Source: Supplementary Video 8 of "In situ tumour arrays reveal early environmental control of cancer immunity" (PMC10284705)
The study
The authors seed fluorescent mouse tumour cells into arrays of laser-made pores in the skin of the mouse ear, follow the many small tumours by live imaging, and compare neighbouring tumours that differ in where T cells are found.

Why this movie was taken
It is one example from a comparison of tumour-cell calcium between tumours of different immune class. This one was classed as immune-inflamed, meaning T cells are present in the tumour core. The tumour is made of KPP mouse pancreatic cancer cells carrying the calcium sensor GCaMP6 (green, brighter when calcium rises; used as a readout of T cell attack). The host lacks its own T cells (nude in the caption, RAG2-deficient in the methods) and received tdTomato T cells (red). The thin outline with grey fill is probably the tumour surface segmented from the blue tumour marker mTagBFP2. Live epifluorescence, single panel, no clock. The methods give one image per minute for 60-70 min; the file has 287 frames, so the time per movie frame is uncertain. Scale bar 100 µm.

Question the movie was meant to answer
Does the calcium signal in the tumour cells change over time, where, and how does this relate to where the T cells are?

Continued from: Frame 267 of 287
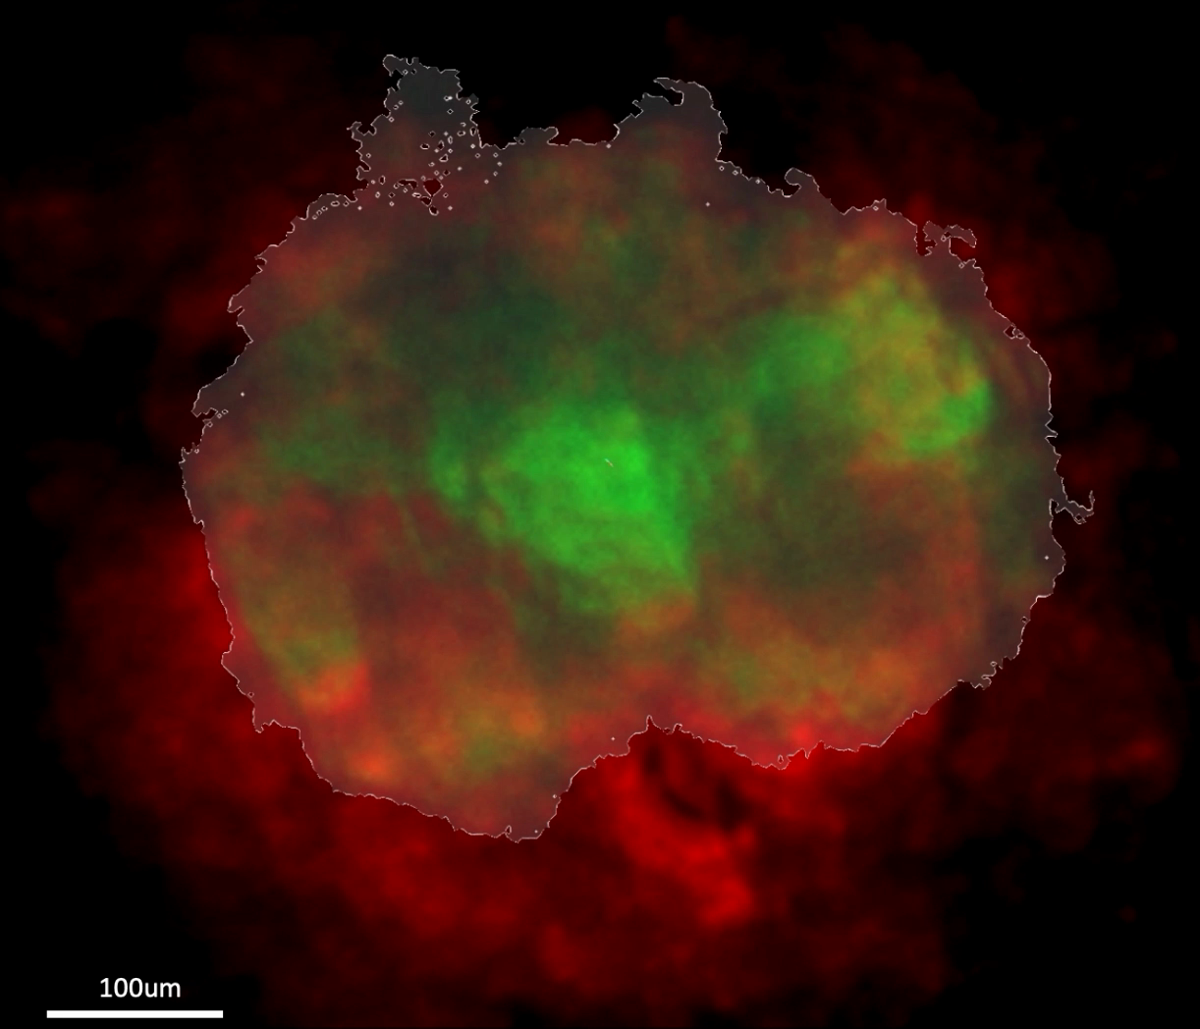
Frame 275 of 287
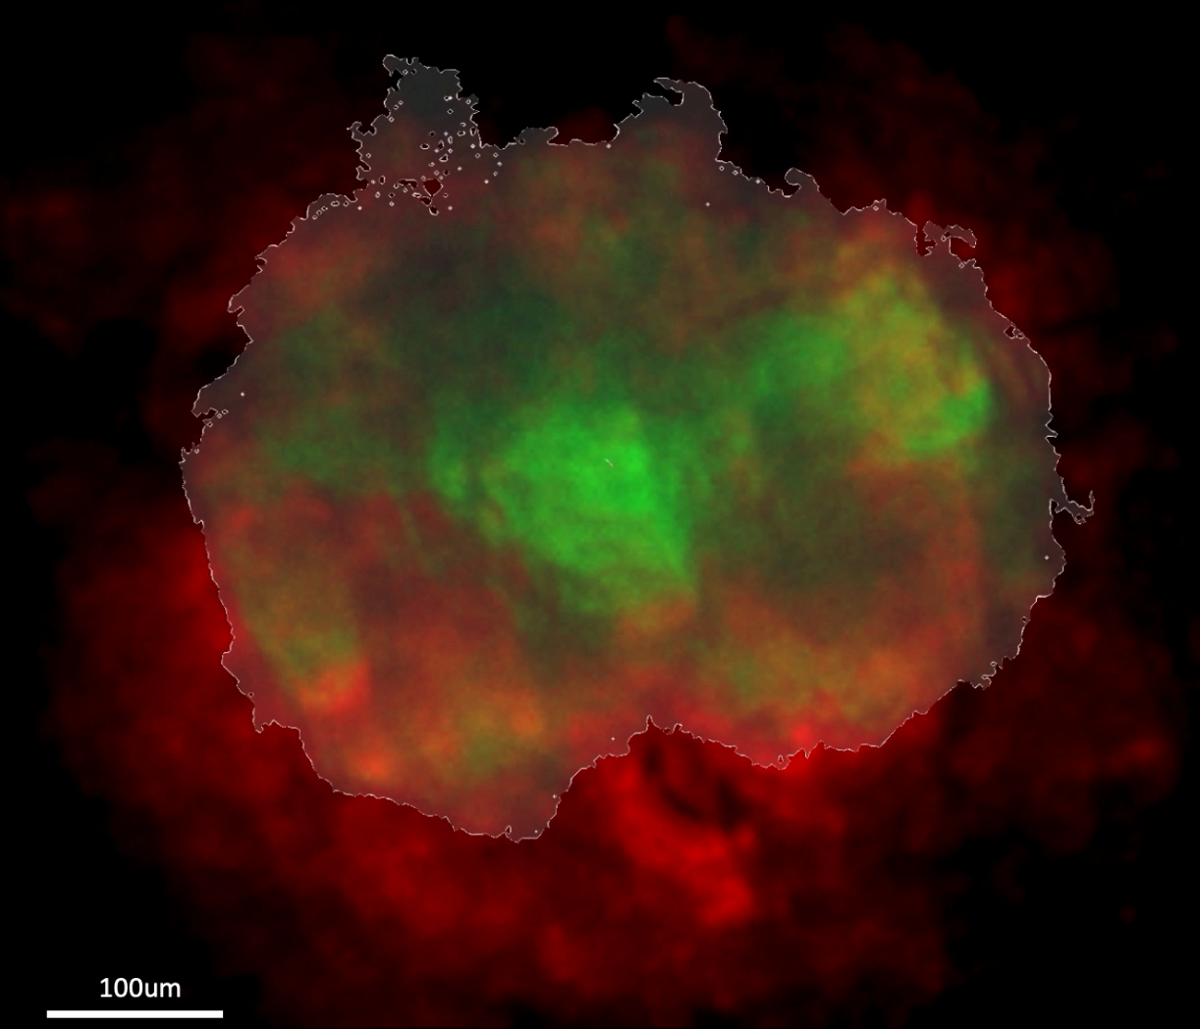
No change in the system can be read here, because these movie frames hold the same recorded image as frame 267. The tumour cells on the inner side of the flank patch are still at the one partly lowered GCaMP6 level seen there; whether they are clearing further is unknown. That residual signal could be baseline sensor fluorescence or a calcium elevation that persists. The tdTomato T cell group in the marginal lobe remains in place as one group beside tumour cells whose calcium is not raised, so T cells nearby again coexist with a low signal. This still picture cannot show that T cell attack or spontaneous signalling has stopped.

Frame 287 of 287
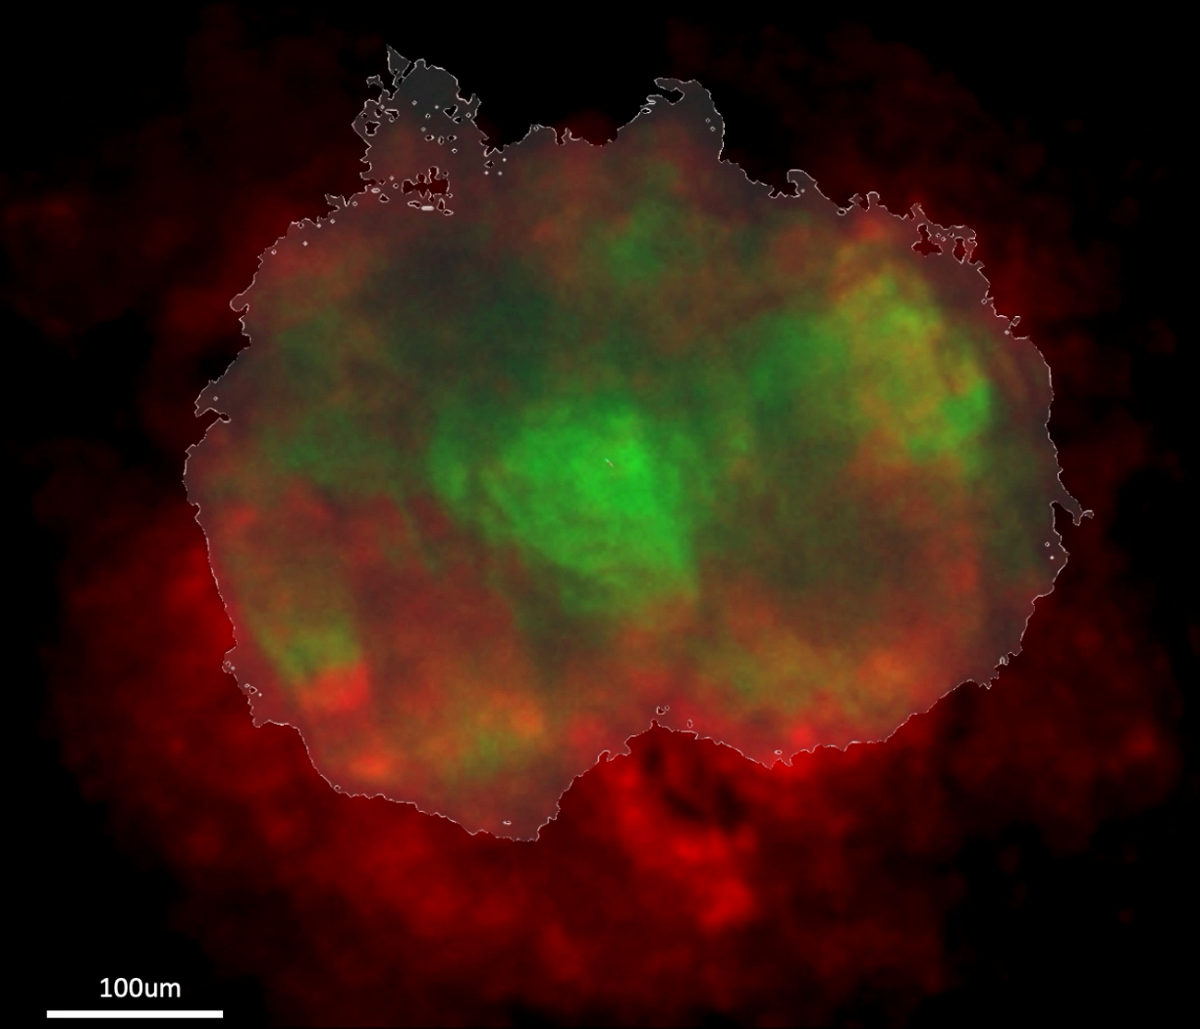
The tumour cells on the inner side of the flank patch continue clearing calcium: their GCaMP6 signal dims at frame 276 and again at frame 280, nearly to where it began. Fine texture in the flank sharpens at the second step, so defocus explains this fall poorly, and the residual signal at frame 275 was probably a lingering calcium rise.

Toward the margin opposite the T cell cuff, a focus about 20-25 µm long appears at frame 276 and becomes broader and fainter at frame 280. It lies where the streak fired at frames 231-238, so the same cells probably raise their calcium again, in a place where T cell signal is weak.

In the marginal lobe, tumour cells beside the T cell group brighten by frame 280, but only back to about their usual level after a dip, and the tdTomato group sharpens simultaneously. A third calcium rise there is therefore not established. The T cells remain as one group.

Across the movie, calcium rises stay local and asynchronous and recur at several spots. They occur in T cell-rich and T cell-poor tissue alike, so T cell attack remains plausible but unproven.

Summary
In this T cell-inflamed tumour, cytotoxic T cells could injure tumour cells with perforin, letting calcium enter and GCaMP6 brighten; signalling without attack can look the same. Tumour cells in the core kept a high GCaMP6 level throughout, with a slow overall decline of about 9% that bleaching could explain, while rises about 15-60 µm across came and went there and elsewhere. A core focus rose from frame 6, peaked at 10-18 and was gone by 35; other core cells followed at 42-65. Cells between the core and the margin opposite the cuff fired at 62, 231 and 276. Flank-side and nearby marginal cells fired at 66, 112-159 and 188-203, and a broader inner-flank rise ran from 249 to about 280. A compact T cell group in the marginal lobe, present early, brightened from about frame 131 to 196 and stayed. Tumour cells beside it rose at 204-215 and 239-248. T cell signal rose by about 10% in the margin near the cuff and in the flank, and fell just outside the flank, but stayed flat in the core. The file holds only 41 distinct images, each repeated for about seven movie frames: roughly 40 min at one image per minute, or about 1.5-1.7 min per image if they span 60-70 min.

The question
Yes, tumour-cell calcium changes over time, locally and asynchronously, on top of a steady pattern, with no visible wave. The clearest rises are in the core, between core and margin, at the flank and in the marginal lobe; many last one or two recorded images, a few last three or four. Their sites do not favour T cell-rich tissue as a whole: across about three dozen listed rises, T cell signal at the site was on average no higher than elsewhere in the tumour. The marginal-lobe rises about 25 µm from the compact T cell group fit attack, but the largest core rise occurred in some of the weakest T cell signal. Epifluorescence hides contact and depth, and focus confounds some weaker events, so this movie does not show that T cells caused the rises. In the same study's T cell-free example a few single tumour cells also flash, though much less than in its examples with T cells, so some firing needs no T cell.

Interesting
1. Several spots fired more than once: one in the core (42-53 and 168-179), one between core and margin (231-238 and 276-287, with a focus about 20 µm away at 62), and one at the flank corner (112, 156, 188-203). The first two have weak T cell signal. This suggests excitable cells that fire repeatedly, or hidden resident T cells. The recurrence is clear, its cause is not. Confocal imaging every few seconds, with tumours lacking T cells and purinergic or gap-junction blockers, would test it.

2. Tumour cells beside the compact T cell group rose twice, after that group had brightened. This could reflect serial sublethal hits, each of which lasts a median of 30 s in cultured melanoma cells (PMC8410835), or repetitive signalling. Confidence is low to moderate. Perforin-deficient or antigen-mismatched T cells, with a death reporter, would separate them.

3. T cell signal increased slowly in the margin and flank but not in the core, where GCaMP6 stayed highest. T cells may be entering from the flank side without reaching the core cells, though slow depth drift could look similar. The high core signal could mean raised resting calcium, more sensor or more cells. Three-dimensional T cell tracking and a ratio of GCaMP6 to a calcium-insensitive marker would test both.

